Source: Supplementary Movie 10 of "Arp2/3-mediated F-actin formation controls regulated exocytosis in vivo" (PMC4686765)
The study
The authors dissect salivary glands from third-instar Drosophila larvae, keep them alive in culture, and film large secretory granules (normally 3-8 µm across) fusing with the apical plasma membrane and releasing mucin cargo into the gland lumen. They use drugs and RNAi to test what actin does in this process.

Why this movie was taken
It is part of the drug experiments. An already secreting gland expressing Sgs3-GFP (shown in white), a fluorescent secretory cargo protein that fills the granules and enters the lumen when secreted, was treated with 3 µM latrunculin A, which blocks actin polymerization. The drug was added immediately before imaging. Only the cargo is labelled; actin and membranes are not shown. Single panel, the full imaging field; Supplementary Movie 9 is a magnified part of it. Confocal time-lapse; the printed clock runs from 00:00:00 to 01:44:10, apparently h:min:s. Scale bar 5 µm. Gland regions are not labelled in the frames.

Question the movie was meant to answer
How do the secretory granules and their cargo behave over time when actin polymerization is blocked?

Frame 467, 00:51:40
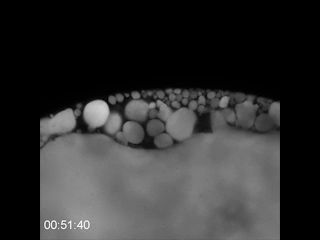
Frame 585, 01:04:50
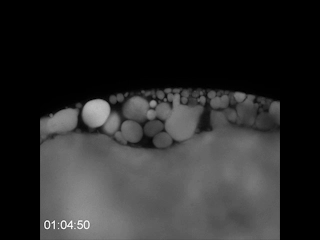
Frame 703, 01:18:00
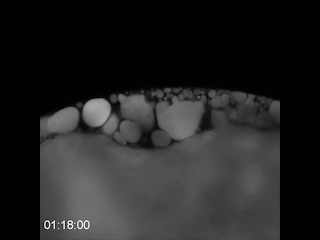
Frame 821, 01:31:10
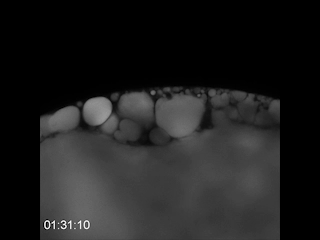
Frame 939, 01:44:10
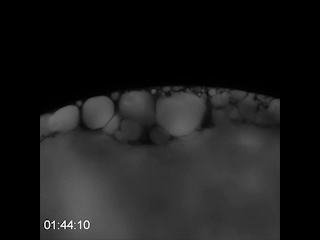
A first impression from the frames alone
Compound fusion may run until about one giant per cell, halting at lateral cell borders. Frames: after about 1:11 the largest body and the tapered body lie along a thin, nearly straight dark line for about 33 minutes without opening, although both took in neighbours shortly before. The largest body is bounded on its other side by the dark gap. Inference: the surviving interfaces could be lateral plasma membranes, so cell boundaries would set the final giant size. This offers a simpler explanation than differences in fusion machinery for some contacts that never fuse. No membrane is labelled, so borders are unproven.

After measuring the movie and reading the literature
A lasting gap between two giant secretory granules
In one drug-treated fly salivary gland, two swollen secretory bodies press together for about half an hour without visibly merging; whether a cell border lies between them cannot be told, but in two sister movies with visible borders more than one large body sits in the same cell.

The test this claim most needs, a membrane marker in this gland, cannot be run: only cargo is labelled. So whether the cleft is a cell border is untested. What can be checked is the line, the timing of fusion, and the number of giants per cell in sister movies.

The line is real in this one contact. It lies at x about 155 from frame 641 to the end and is straight to about 0.3-0.7 px from frame 751 to 901. It fades late, depth 0.6 to 0.24, and its lowest part is hardly resolved at the end. Both bodies had just taken in a neighbour.

Fusion does not simply stop at a barrier. A proxy for sudden change falls about thirty-fold from the first to the seventh eighth of the movie, starting long before this contact; it is not monotone and also counts early jitter. A few granules still join both bodies after the line forms.

Nor does the line look like a fixed old wall. Early occupancy shows less-used strips at x 86 and 204 but none at 155, although the same test finds 155 later. At about frame 587 the two sides interlocked by 8-10 µm and the contact then straightened. Against this reading: a shallow dip lies 5 µm to the left, the granule's assignment to the right-hand body rests on shape, a membrane can bend, and no clear merger crosses the divide.

The end state of one giant per cell is contradicted in 2 of 2 cells with visible borders. In Movie 16 (cytochalasin D), to the right of a Lifeact-marked border and around one nucleus, two giants are present from about 55 to 87 min and a third large body touches the right-hand one for about the last 12 min. The two giants are on opposite sides of the nucleus and do not touch. A beaded line between the third body and the right-hand giant could be a vesicle rim or, less likely, another border; then the cell would still hold two large bodies. In Movie 14 (latrunculin), a cell bounded on both sides holds a touching pair of ringed bodies, seen for about 5 min, plus another large body. That movie lasts 13 min, so it says nothing about the end state. Neither cell is from this gland.

The paper reports the compound fusion and shows this movie only to 15 min; sequential fusion into 'blobs' is known here. What remains is one long-lived contact: facet about 55%, lateral membrane about 30%, cause untested.

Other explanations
Rival A: the cleft is a lateral plasma membrane, about 30%. For: no clear crossing; it runs nearly basal to apical; a border near 155 would suit cell spacing if the dark gap at x 205 is a nucleus (10 x 14 µm by eye, near the size of the one in Movie 16). Against: no early corridor at 155 and an S-shaped divide at 587. If it is a border and x 86 the next one, that cell would still hold about four enlarged bodies; further unseen borders could lie between those, so this is weak.

Rival B: membranes already open to the apical surface do not fuse with each other, about 10%. For: two myosin-ringed bodies stay side by side in Movie 14. Against: some mergers here (dark into tapered, small into largest) may have been between two opened bodies. Not testable with cargo alone.

Rival C: imaging artefact or out-of-plane overlap, about 5%. No duplicated frames and no jump that would make the line; late fading may be focus.

The dark gap right of the largest body: border or nucleus, undecided.

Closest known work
Nearest, PMC4686765 (opened in part): same movie; reports expansion and compound fusion under both actin drugs. Different: nothing found on where or when it stops.

PMC10501449 (opened by keyword): BAR-domain knockdowns in the same gland give compound exocytosis, vesicles fusing in turn to one already fused to the cell membrane, making a large 'blob'. Same kind of event, different cause; the passages found state no per-cell limit.

PMC10038153 (opened by keyword, no match). PMC8191493 (tried, not available). PMC9813115 and PMC11588341 (abstract openings only): homotypic fusion in granule maturation, a different stage.

Left as new: only the description of one late, long-lived contact.

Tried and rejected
Seed-to-seed connectivity as a general contact clock: rejected, blur joins visibly separate pairs. By the same measure the lower-left body fades into the tapered one late (0.64 at 641 to 0.94 at 935), so it may have fused or left focus; the count of six bodies holds for frame 703 only.
Straightness before 751 over the full length: rejected, the minimum search jumped to other gaps in the top rows.
A first scale-bar crop and first Movie 16 script failed and were redone.
Movie 12 and Movie 19 (Arp3 RNAi) show large bodies but no labelled borders. Movie 19 also shows straight contacts between large bodies, without proof that they share a cell.
In Movie 16 the body filled in the Lifeact channel was read as the nucleus and not counted.

